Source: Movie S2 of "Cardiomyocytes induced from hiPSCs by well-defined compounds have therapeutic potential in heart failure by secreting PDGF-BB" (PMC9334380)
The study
The authors differentiate human induced pluripotent stem cells (hiPSCs) into cardiomyocytes in culture. They compare a standard scheme (CHIR99021, then bFGF, then IWP2) with the same scheme plus a "saponin+ compound", a defined mix of seven ingredients including icariin, salvianolic acid B and ginsenoside Rg1. They also test the cells in mice with heart failure.

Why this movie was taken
It shows the living culture made with the compound scheme on day 15 of differentiation; a companion movie shows the standard scheme. The main hiPSC line was reprogrammed from urine cells (UC), but the line filmed is not stated for this movie. The view is a single panel through an inverted microscope: a bright round field on a black surround, with no stain or fluorescent marker described. No clock or scale bar is seen in the first and last frames; frame interval and magnification are not given.

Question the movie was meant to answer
Do the cells in this culture show any spontaneous movement and, if so, where in the field, how often, how strongly, and how is it coordinated between regions?

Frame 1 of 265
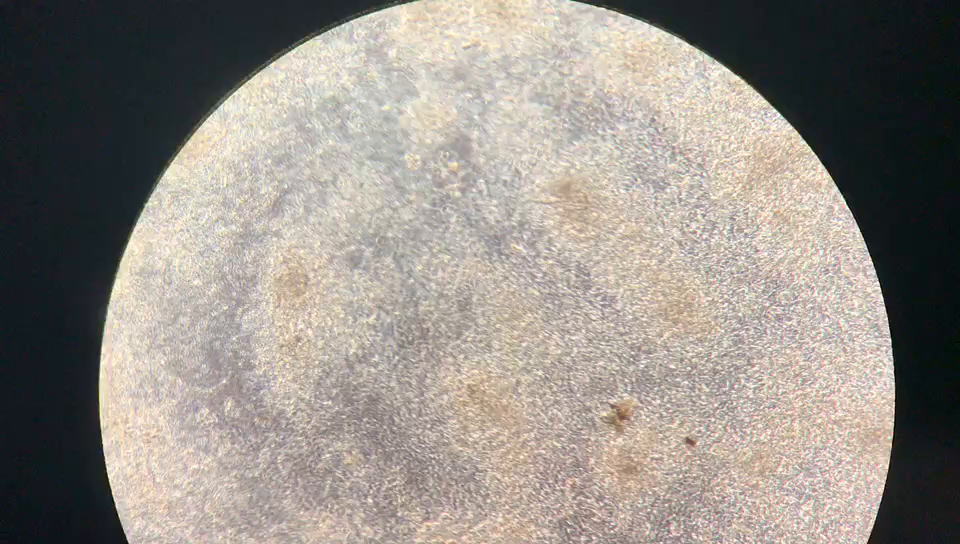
This culture is a sheet of human iPSC derivatives at day 15, after CHIR99021 activated Wnt signalling to push cells toward mesoderm and IWP2 then blocked Wnt secretion to favour cardiac fate, here with the saponin+ compound. In other hiPSC cultures of this age, immature cardiomyocytes often beat without a stimulus: membrane currents and calcium cycling from internal stores depolarise them, calcium enters through L-type channels and triggers further release, and calcium binding to troponin lets myosin pull on actin. Gap junctions can spread each action potential between neighbours, while adhesions transmit force, so non-contracting cells may be tugged passively. The movie asks whether this layer moves by itself, and whether its regions share one rhythm.

The cells now form a confluent, densely packed layer with no obvious bare gaps. Hazy, darker mounds within it are probably thicker, piled-up patches, and the close-up includes one beside a smoother, greyer area; the small dense clumps are probably dead cells or debris. Without a marker, only light refraction gives contrast, so cardiomyocytes cannot be told from fibroblast-like or other cells. A single frame cannot show whether the sheet is resting or contracting, so it serves as the reference position for any later displacement.

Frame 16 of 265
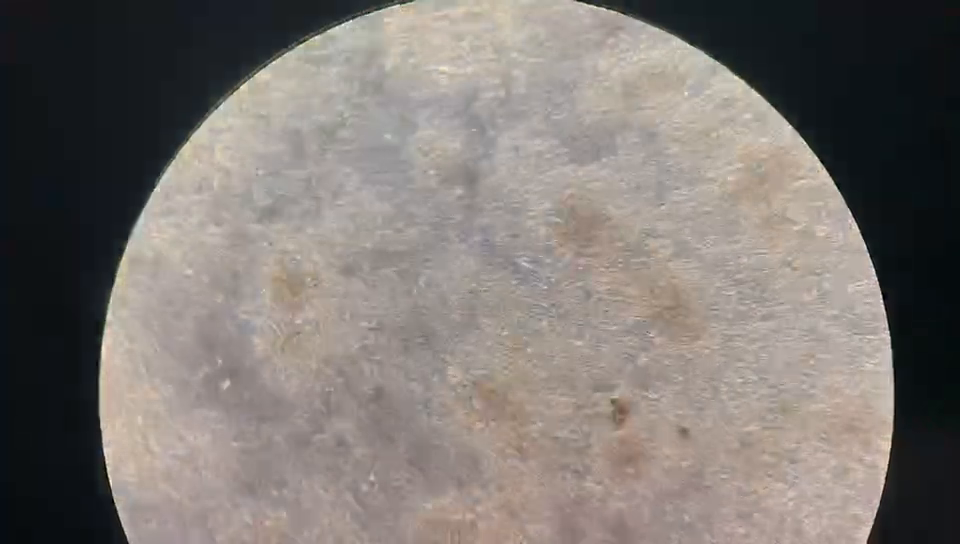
The sheet moves and deforms in a way that fits spontaneous contraction. Dense mounds and the attached dark clump shift sideways together until about frame 9, and most swing back by frame 16, while the edge of the illuminated field stays fixed. A moved dish could add a shared shift, but it would carry every region equally. Here the clump travels about half as far again as the mound on the opposite side, and the upper mounds also move inward and have not returned when the lower ones have. The upper-right mound and its lower neighbour end roughly 15% closer together, and the gap to the clump narrows by a similar amount, so the tissue there has shortened.

Coupled cardiomyocytes are probably pulling through their adhesions, the lower part relaxing while the upper part is still shortened or being pulled. That lag could reflect a spreading action potential or uneven stiffness. One excursion gives no rhythm, and image smearing hides fine cell detail, so the cells that generate the force cannot be identified.

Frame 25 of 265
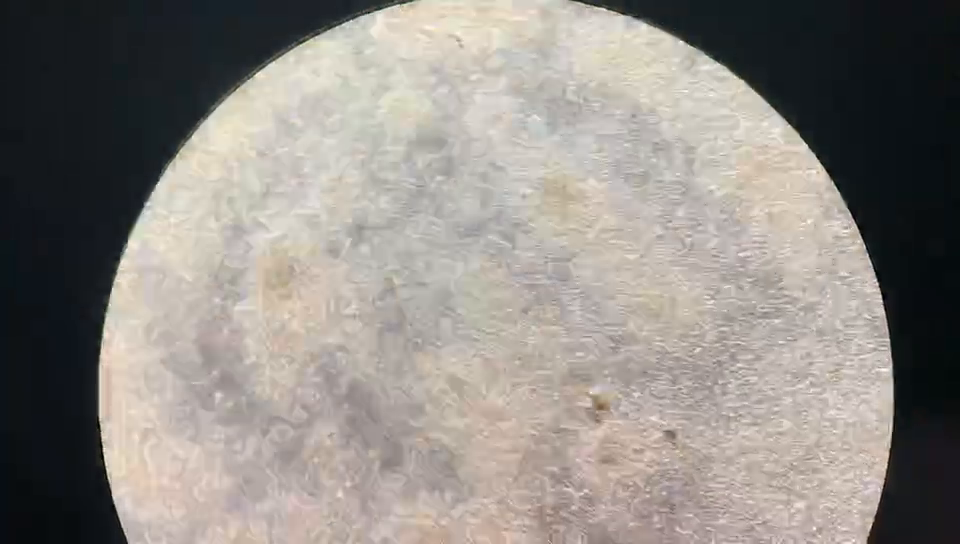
The sheet reaches the far end of its outward swing and starts inward again, which makes repeated spontaneous beating more likely. The dark clump turns near frame 19 without a clear pause and by frame 25 has covered a little over half the way back to its frame 9 position. The upper mounds, which lagged earlier, now move away from the clump: the tissue between the upper-right mound and clump lengthens by about 13% by frame 23, and the upper-right mound also separates again from its lower neighbour. That recovery supports reversible shortening of the tissue between them.

The sheet again moves unevenly: between frames 19 and 25 the clump travels clearly farther than the left-hand mound, which argues against a simple shift of the dish. In the upper tissue, calcium is probably being pumped back into stores and extruded, letting cross-bridges detach, or neighbours may be stretching it. The far-out posture need not be a resting one, because the sheet does not stay there. The inward swing has not reversed, so a beat interval cannot yet be measured. The field-wide brightening probably reflects camera exposure rather than physiology.

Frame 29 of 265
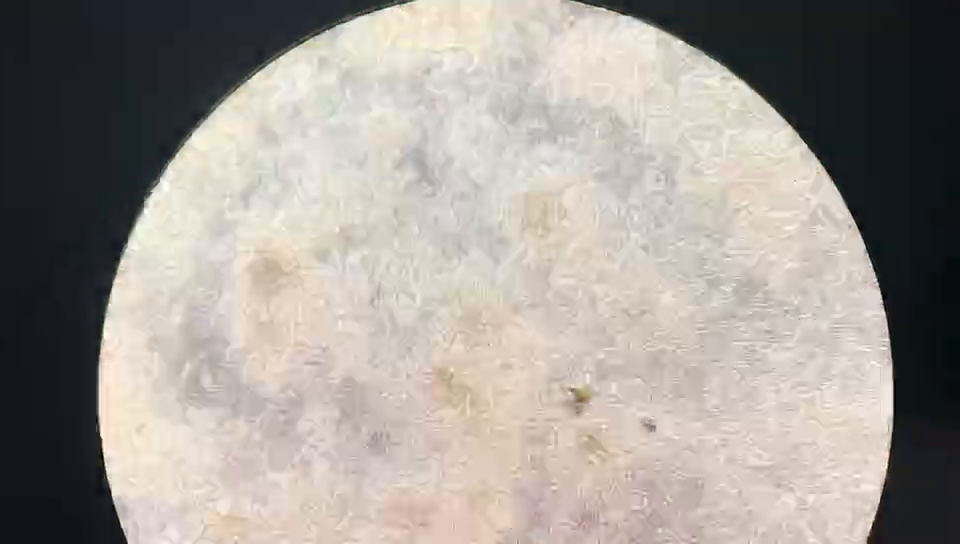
The sheet finishes its inward swing, so it has now gone through one full cycle, which strengthens the case for spontaneous beating. The dark clump and its smaller companion keep moving toward the left-hand mound and reach their inner limit at about frame 29, matching the posture of frames 8 and 9. The upper-right mound moves down toward the clump, and the tissue between them shortens by roughly 13%. The left-hand mound again shifts less. This repeats the first swing's pattern, with inward movement above late in the swing, so its route probably reflects a stable activation path or fixed differences in stiffness and anchorage.

The two inner turns suggest a cycle of about 21 frames; without a frame interval, this gives no beat rate. Tissue converges during the inward swing, so this phase is probably not pure relaxation: cardiomyocytes may be actively shortening and pulling their neighbours. The tissue between the left-hand and lower mounds is already lengthening slightly by frame 29 while the upper tissue still shortens, a first hint that regions do not shorten together. Calcium or voltage signals would be needed to separate pull from recoil.

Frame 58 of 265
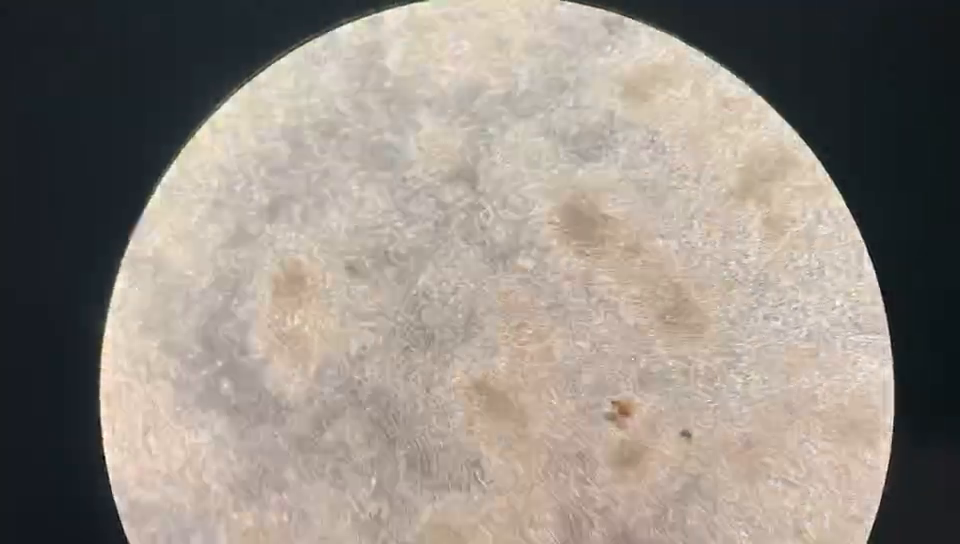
The sheet makes a second outward stroke, swings back and is well into a third, which makes rhythmic, self-driven contraction the best reading. The dark clump is farthest out near frame 40, turns inward-to-outward near frame 50 and is far out again at frame 58. Inner turns near frames 8, 29 and 50 lie about 21 frames apart, with no loss of reach. The clump and upper-right mound travel roughly one and a half times as far as the left-hand mound, so that region may be stiffer, better anchored or less contractile.

The regions shorten one after another. Tissue between the left-hand and lower mounds shortens by about a tenth by frame 48. Between frames 48 and 53 the upper-right mound then moves inward while the clump barely shifts, shortening the tissue between them by a further tenth or so; that tissue had lengthened by about a fifth between frames 34 and 43, just as quickly. Lower-left cardiomyocytes therefore probably reach full shortening first and the upper ones some five frames later. The order could reflect mechanical pull rather than electrical spread.

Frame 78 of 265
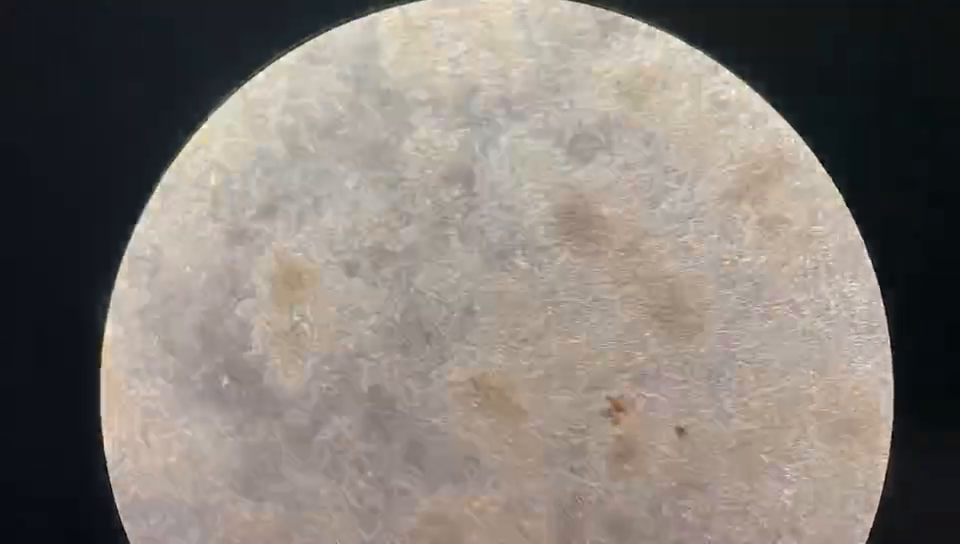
The sheet completes its third outward stroke, swings back and is well into a fourth, so spontaneous contraction continues without a visible pause. The clump turns near frame 60, is back by frame 71 and is far out again at frame 78. Outward extremes near frames 19, 40 and 60 and inward ones near 29, 50 and 71 keep the cycle at about 21 frames, so the pacemaking rhythm is steady.

During the return, tissue between the left-hand and upper-right mounds shortens by about 7%. Tissue between the upper-right mound and clump lengthens until about frame 65, then shortens by nearly a fifth by frame 75, when the clump is already moving out again. The upper mound therefore follows a loop, as expected if cardiomyocytes with different orientations or activation times pull in turn. The return swing probably includes active shortening, and shortening above carries on into the start of the next stroke. All regions also share a displacement, so some whole-dish sway cannot be excluded.

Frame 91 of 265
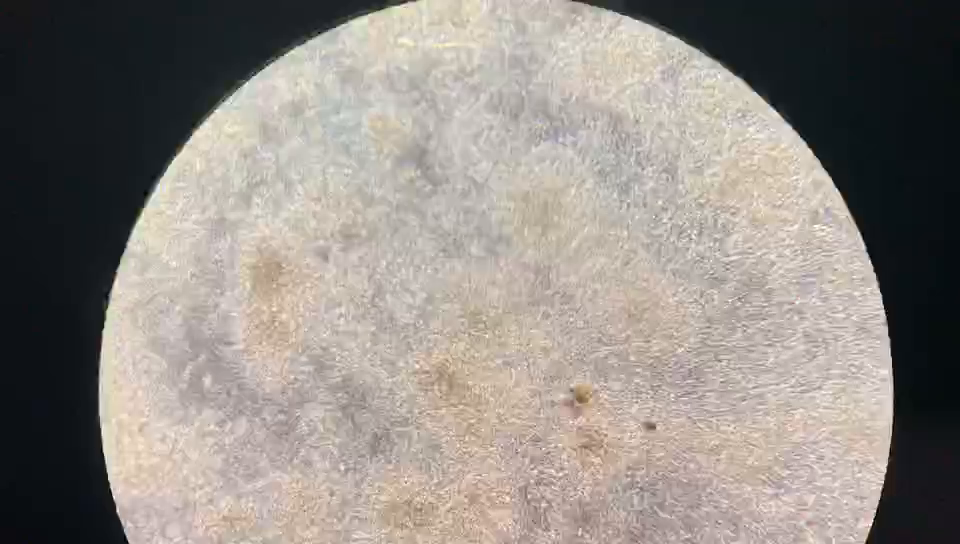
The sheet turns at the end of its fourth outward stroke and swings back, so the self-driven rhythm persists at an unchanged pace. The dark clump is farthest out at frames 80 to 82 and returns steadily to its inner limit by frame 91. The four outward extremes, near frames 19, 40, 60 and 81, lie 20 to 21 frames apart, as expected of one stable pacemaking source, with no sign that the cells are slowing as the dish is filmed.

The lower mound starts back slightly before the clump and closes on the left-hand mound by roughly a tenth by frame 89, while tissue between the clump and the upper-right mound lengthens until about frame 85, then shortens by about 15%. Cardiomyocytes in the lower-left region therefore probably pull first and those above follow, which fits active shortening during the return. The clump again travels farther than the left-hand mound. The upper mounds fade around frames 87 to 91, when their tissue has just been stretched, while the left-hand mound darkens as its own tissue shortens. Local thinning and thickening is therefore a likelier cause than exposure, which would change all mounds alike, though movement through focus remains possible.

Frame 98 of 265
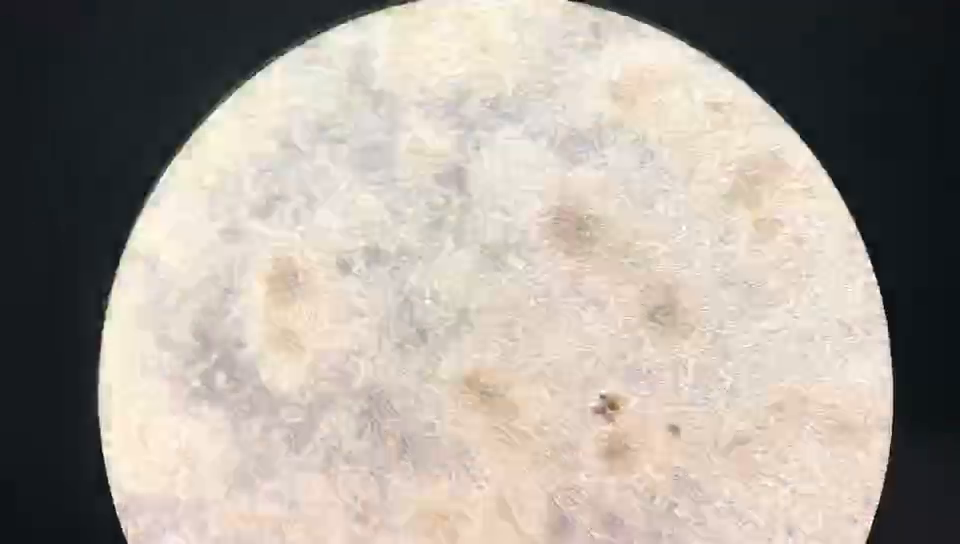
The sheet turns from its return into a fifth outward stroke, keeping a pace near 21 frames: the dark clump reverses at about frames 91 to 92, some 20 to 21 frames after its previous inner turn. The first movement is local. From frame 91 to 93 the upper-right mound moves toward its lower neighbour while the clump barely shifts, and by frame 98 the tissue between the two mounds is about a tenth shorter. Cardiomyocytes there are probably contracting late in the cycle, as in earlier ones.

All regions then swing outward together, and over this part of the stroke the lower mound and clump travel nearly twice as far as the left-hand mound. The tissue between the left-hand and lower mounds, which had shortened during the last return, lengthens by just under a tenth, as expected if cells there are relaxing or being stretched by those above. Some shared dish sway may still add to this. The upper-right mound and its neighbour darken strongly while the tissue between them compacts, which fits local thickening as these cells shorten.

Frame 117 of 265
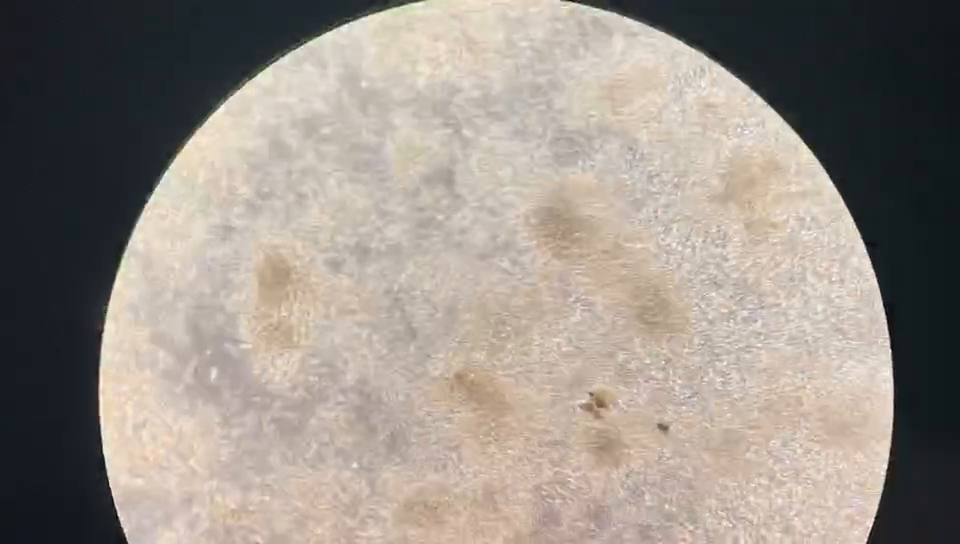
The sheet completes its fifth outward stroke, swings back and begins a sixth, so self-driven contraction continues with no skipped beat. The dark clump is farthest out near frames 101 to 104, turns at about 112 and is moving out again by 117. Strokes still recur about every 21 frames.

The tissue shortens in sequence. Between the left-hand and lower mounds it contracts by roughly a tenth from frame 101 to 111. Between the upper-right mound and clump it instead lengthens by about a fifth until frames 104 to 107, then shortens by a similar amount by about 114. Lower-left cardiomyocytes therefore probably pull first, stretching those above, which reach full shortening about a quarter of a cycle later. In other hiPSC-cardiomyocyte sheets paced excitation spreads at about 20 cm/s [PMC7511828], but waves circling in tissue rings slow to about 2 cm/s [PMC7070090]. A lag of several frames may therefore mean slow conduction here, but fibre orientation or elastic loading could produce it too.

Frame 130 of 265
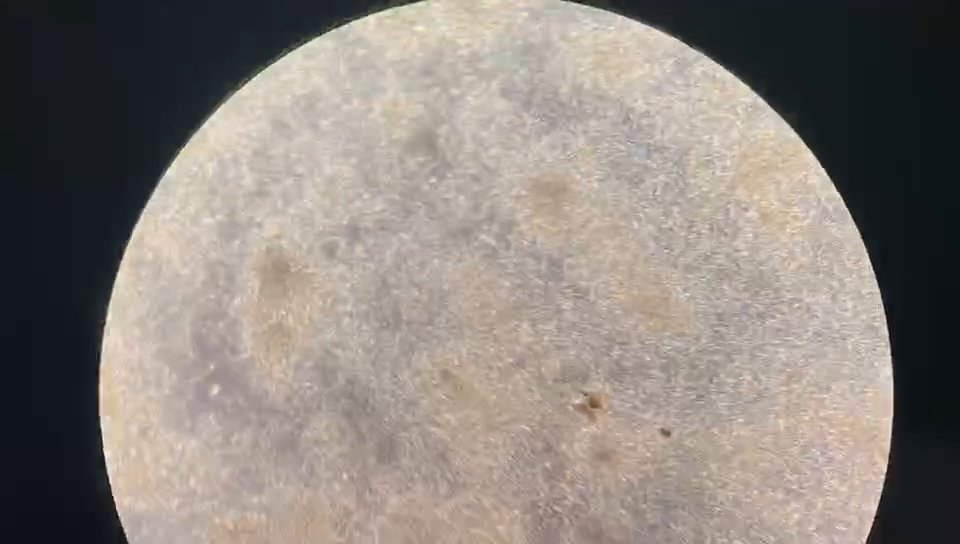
The sheet finishes its sixth outward stroke and starts back, again with the lower-left tissue leading. The dark clump is farthest out near frame 123, some 21 frames after its previous extreme, so the rhythm holds steady. Between frames 121 and 123 the lower mound has stopped advancing sideways while the clump still creeps outward. By frame 130 the lower mound has closed on the left-hand mound by roughly a tenth.

Meanwhile the tissue between the upper-right mound and clump stretches by about 13% from frame 121 to 127, and the gap between the lower mound and clump widens only slightly. Shortening beside lengthening cannot come from rigid dish sway. Probably cardiomyocytes in the lower-left tissue shorten first and pull on neighbours that are still relaxed or compliant. The upper gap has just begun to narrow by frame 130, so its later shortening is only starting. The left-hand mound darkens over this return while the lower and right-hand mounds pale, matching which tissue is compacting and which is stretched, so local thickness or height probably changes with contraction.

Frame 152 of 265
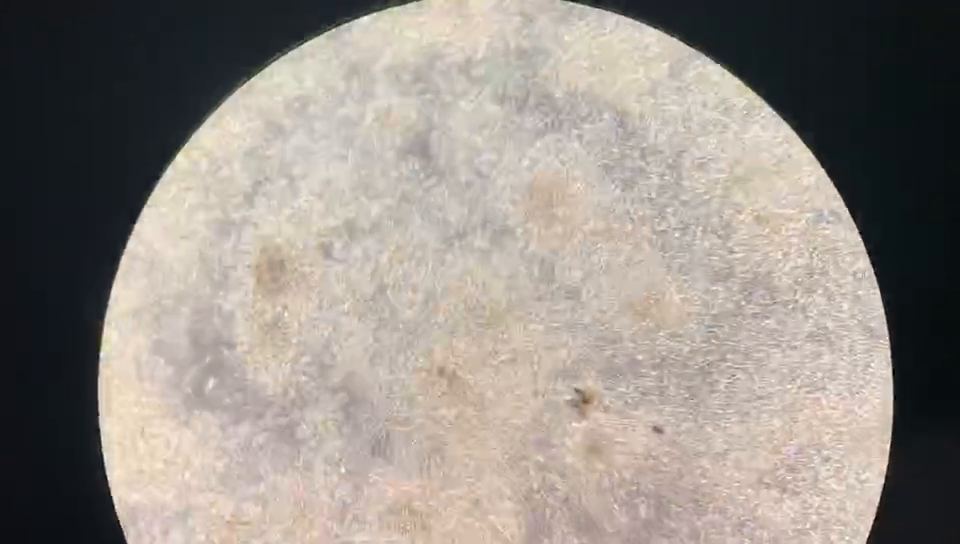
The sheet finishes its seventh return, makes a seventh outward stroke and starts back, so spontaneous contraction still runs at one pace with no obvious weakening. The dark clump turns near frame 133, is farthest out near frame 144 and is almost back by 152, again a cycle of about 21 frames.

The late shortening left open last time now appears: the tissue between the upper-right mound and clump contracts by about 15% by frames 134 to 136, and is lengthening again by 141. It stretches by a further 15% by frames 145 to 148, while the lower mound is already swinging back, ahead of the clump, and closing on the left-hand mound by about a tenth. Lower-left cardiomyocytes therefore probably contract while those above relax or are stretched, two regions sharing one rhythm but out of phase.

The mounds do not darken together. The left-hand mound pales as its tissue lengthens on the outward stroke and darkens on the next return, whereas the upper-right mound is darker at 145 and paler by 152. Local thickening with contraction, or movement through focus, fits this better than camera exposure.

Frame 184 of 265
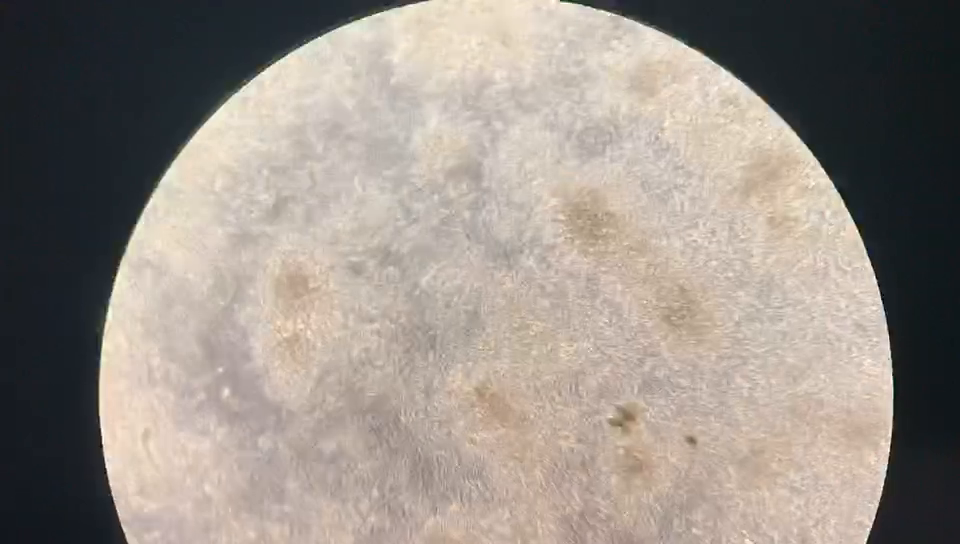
The sheet completes its eighth return and eighth outward stroke, swings back and is nearly out on a ninth, so spontaneous contraction continues with undiminished reach. Matching postures recur at frames 152 and 173, 157 and 179, and 163 and 184, about 21 frames apart, so both the path and the timing are stable. That favours one regular pacemaking rhythm over independently beating patches.

The same regional order returns. At frame 168 the lower mound has already moved toward the left-hand mound, which has barely shifted, shortening the tissue between them by about 6%, and by roughly a tenth by 173. At 168 the clump is still far out and the tissue between it and the upper-right mound is stretched; it then shortens by almost a fifth by frame 179 and is lengthening again at 184. Probably lower-left cardiomyocytes pull first and upper ones follow about a quarter of a cycle later, so the two phases overlap for part of each beat. Repeatable lag fits fixed conduction paths or fibre orientation, but elastic recoil could also contribute. The clump still travels roughly 1.6 times as far as the left-hand mound.

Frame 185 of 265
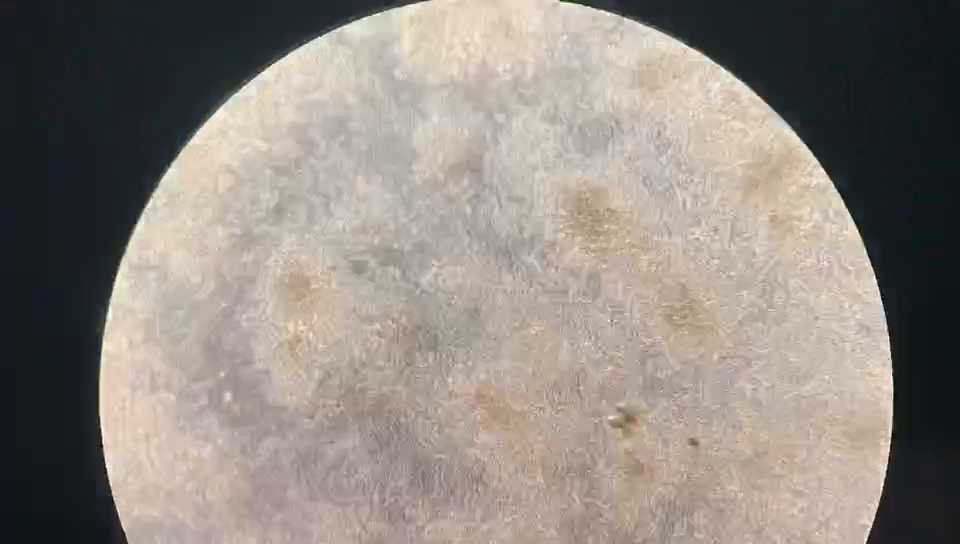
The sheet shows no new event over this single frame step; it is ending its ninth outward stroke and close to the turn. The dark clump, its small companion and the lower mound creep at most slightly farther outward. The upper-right mound still slides away from the clump, lengthening the tissue between them by about 3%, in line with the stretch seen at this point of earlier cycles. Such slow movement of the clump fits the stroke's end, since earlier outward extremes came about 21 frames apart and the next is due about now. Here the sideways pull and the sheet's elastic resistance are probably nearly balanced, while the upper tissue is relaxing or being stretched.

Small changes in fine texture between the two frames are probably video compression, so they do not show cells rearranging or a new wave of contraction.

